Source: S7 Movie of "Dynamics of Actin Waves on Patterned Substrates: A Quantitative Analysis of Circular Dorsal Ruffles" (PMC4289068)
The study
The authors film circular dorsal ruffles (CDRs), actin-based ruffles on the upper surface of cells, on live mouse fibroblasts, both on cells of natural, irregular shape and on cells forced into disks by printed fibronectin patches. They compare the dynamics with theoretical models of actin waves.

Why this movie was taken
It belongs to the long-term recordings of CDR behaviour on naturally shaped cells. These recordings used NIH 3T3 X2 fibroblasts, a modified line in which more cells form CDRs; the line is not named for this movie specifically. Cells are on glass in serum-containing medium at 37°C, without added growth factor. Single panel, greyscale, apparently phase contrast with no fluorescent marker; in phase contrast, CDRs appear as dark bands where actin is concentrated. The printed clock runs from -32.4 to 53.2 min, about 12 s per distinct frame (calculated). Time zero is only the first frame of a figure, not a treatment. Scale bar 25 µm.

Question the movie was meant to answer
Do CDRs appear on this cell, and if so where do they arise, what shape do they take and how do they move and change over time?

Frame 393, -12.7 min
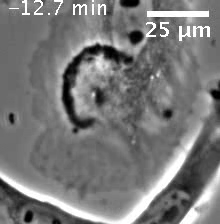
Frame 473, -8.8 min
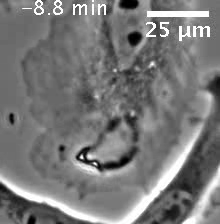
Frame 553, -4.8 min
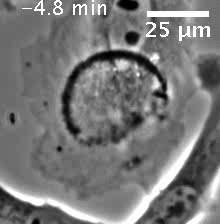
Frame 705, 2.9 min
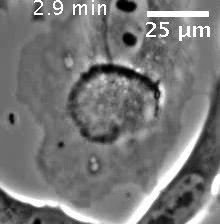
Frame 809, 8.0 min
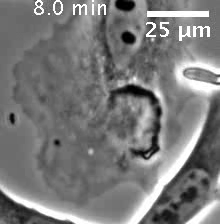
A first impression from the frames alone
One CDR wall behaves as a long-lived rotating wave, about seven turns in one direction at a steady 8-9 min per turn. Seen: wall is always present from about -15 to 42 min. It visits the nuclear tip, free edge, distal lamella, neighbour side and nuclear tip in the same order each time. Matching phases recur, for example small nucleus-facing cups at 23.9, 33.8 and 42.6 min. Known: excitable media support spirals pinned to or meandering about a core. The background expects CDRs that arise, travel and vanish, not one sustained rotor under serum alone. Inference: a broken wall end re-enters recovered cortex. The steady period despite ragged break-up suggests that transit plus refractory recovery sets the clock, not the detailed wall shape.

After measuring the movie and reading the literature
An actin ring turning around a fibroblast
On one mouse fibroblast an actin ruffle keeps circling the same patch of cell surface for about an hour, roughly seven turns in one direction at 6 to 11 minutes each, and the authors already show it and count its turns.

No test in this movie can show what sets the period, since no chemistry is visible and nothing is perturbed. The path of the spiral's tip was not tracked. What follows concerns one cell.

In that cell a circular dorsal ruffle circles the granular cytoplasm below the nucleus. I segmented its dark wall and followed its angle. From -15.3 to 42.6 min it made about seven turns, all counter-clockwise on screen, for most centres in the core; centres off the core gave fewer. The wall was never absent. The phase around six test loops wound in the expected sense in 54 to 82% of frames, not at all in 17 to 42%, and in the opposite sense in 1 to 4%.

Two parts of the first reader's sentence go too far. First, 'one wall': 46 dark patches appeared away from the wall and 20 later joined it. Some are debris or granules, but a real wall appears across the core at about 14.6 min. Second, 'steady': turns lasted 6.0 to 11.4 min across three sites, with means of 8.3 to 8.9 min. They lengthen after the first turn, but the first was itself long, so there is no significant trend over the whole episode.

The frames also show how it began and ended. A closed ring broke into three pieces at about -24 min; two faded, and the third opened into the circling arc. At 42 to 48 min an arc with two free ends grew to a nearly complete ring, which fragmented and was gone by 52.5 min. This fits re-entry of a broken wall end into recovered cortex, an inference I find likely.

Of three other cells opened, S13 shows repeated circling, there around the nucleus; S4 and S11 do not circle by eye.

The source paper already reports this. It calls this movie a spiral wave, gives periods of 5 to 10 min across cells, and counts eight rotations in about 70 min in Figure 3C. S3 Fig shows the segmentation of this cell, S8 shows it in 3-D, and Figure 2G relates recovery time to ruffle size. A later paper models CDRs as bistable fronts and sets rare single spirals aside.

The rotation is real and spiral-like re-entry is its best account, but neither is new. What remains is a description of one start, one end and seven unequal turns.

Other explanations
1. Successive nucleations in a fixed order, giving apparent rotation. For: the detached patches and core walls. Against: no wall-free interval, ordered motion visible in every frame sheet, connected x-y-t object. About 0.1 as the main account; as an occasional contribution, likely.
2. Geometry guides the wave round an annulus, as in S13. Against: here it circles granular cytoplasm, not the nucleus, and ring interiors cover that cytoplasm. About 0.4 as a contributor, 0.05 as sole cause. Not tested.
3. Bistable front with wave instability (2017 model). It produces break-up and spirals, but that paper leaves rare single spirals out of scope. Phase contrast cannot separate it from classic excitability.
4. Artefact. No duplicate kept frames (smallest frame difference 2.26), and the clock advances; debris enters the mask briefly but does not circle. About 0.01.

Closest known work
PMC4289068 (source, opened): same cell, same rotation, about 8.75 min per turn by its count, same active-medium reading. Left as new: turn-by-turn timing and the description of start and end.
PMC5481797 (opened, passages): bistable CDR model with cells of the same line; chaotic spirals and break-up in model and experiment; rare single spirals explicitly left out.
PMC5902610 (opened, passages): RAB35-induced recurrent CDRs re-forming at one place about every 20 min; no spiral rotation in the passages read.
PMC4373947 (correction to the source; seen in search, not opened).

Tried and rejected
Progressive slowing over the rotor's life: I first stated it from six turns, but the first turn was long, and including it removes the trend. Single connected object as proof of one wall: rejected, since 20 detached patches joined the main wall. Off-core centres: fewer turns, because the wall often does not encircle them. Numerical control on S4: net phase -1.4 to 0.8 turn, but its mask (6,000-10,000 px) likely includes cell outline, so it is not relied on. Nuclear-tip and left sites: double events from broken walls. Swept area as cause of period: inconclusive. Not run: path of the phase singularity, and any marker or perturbation test.

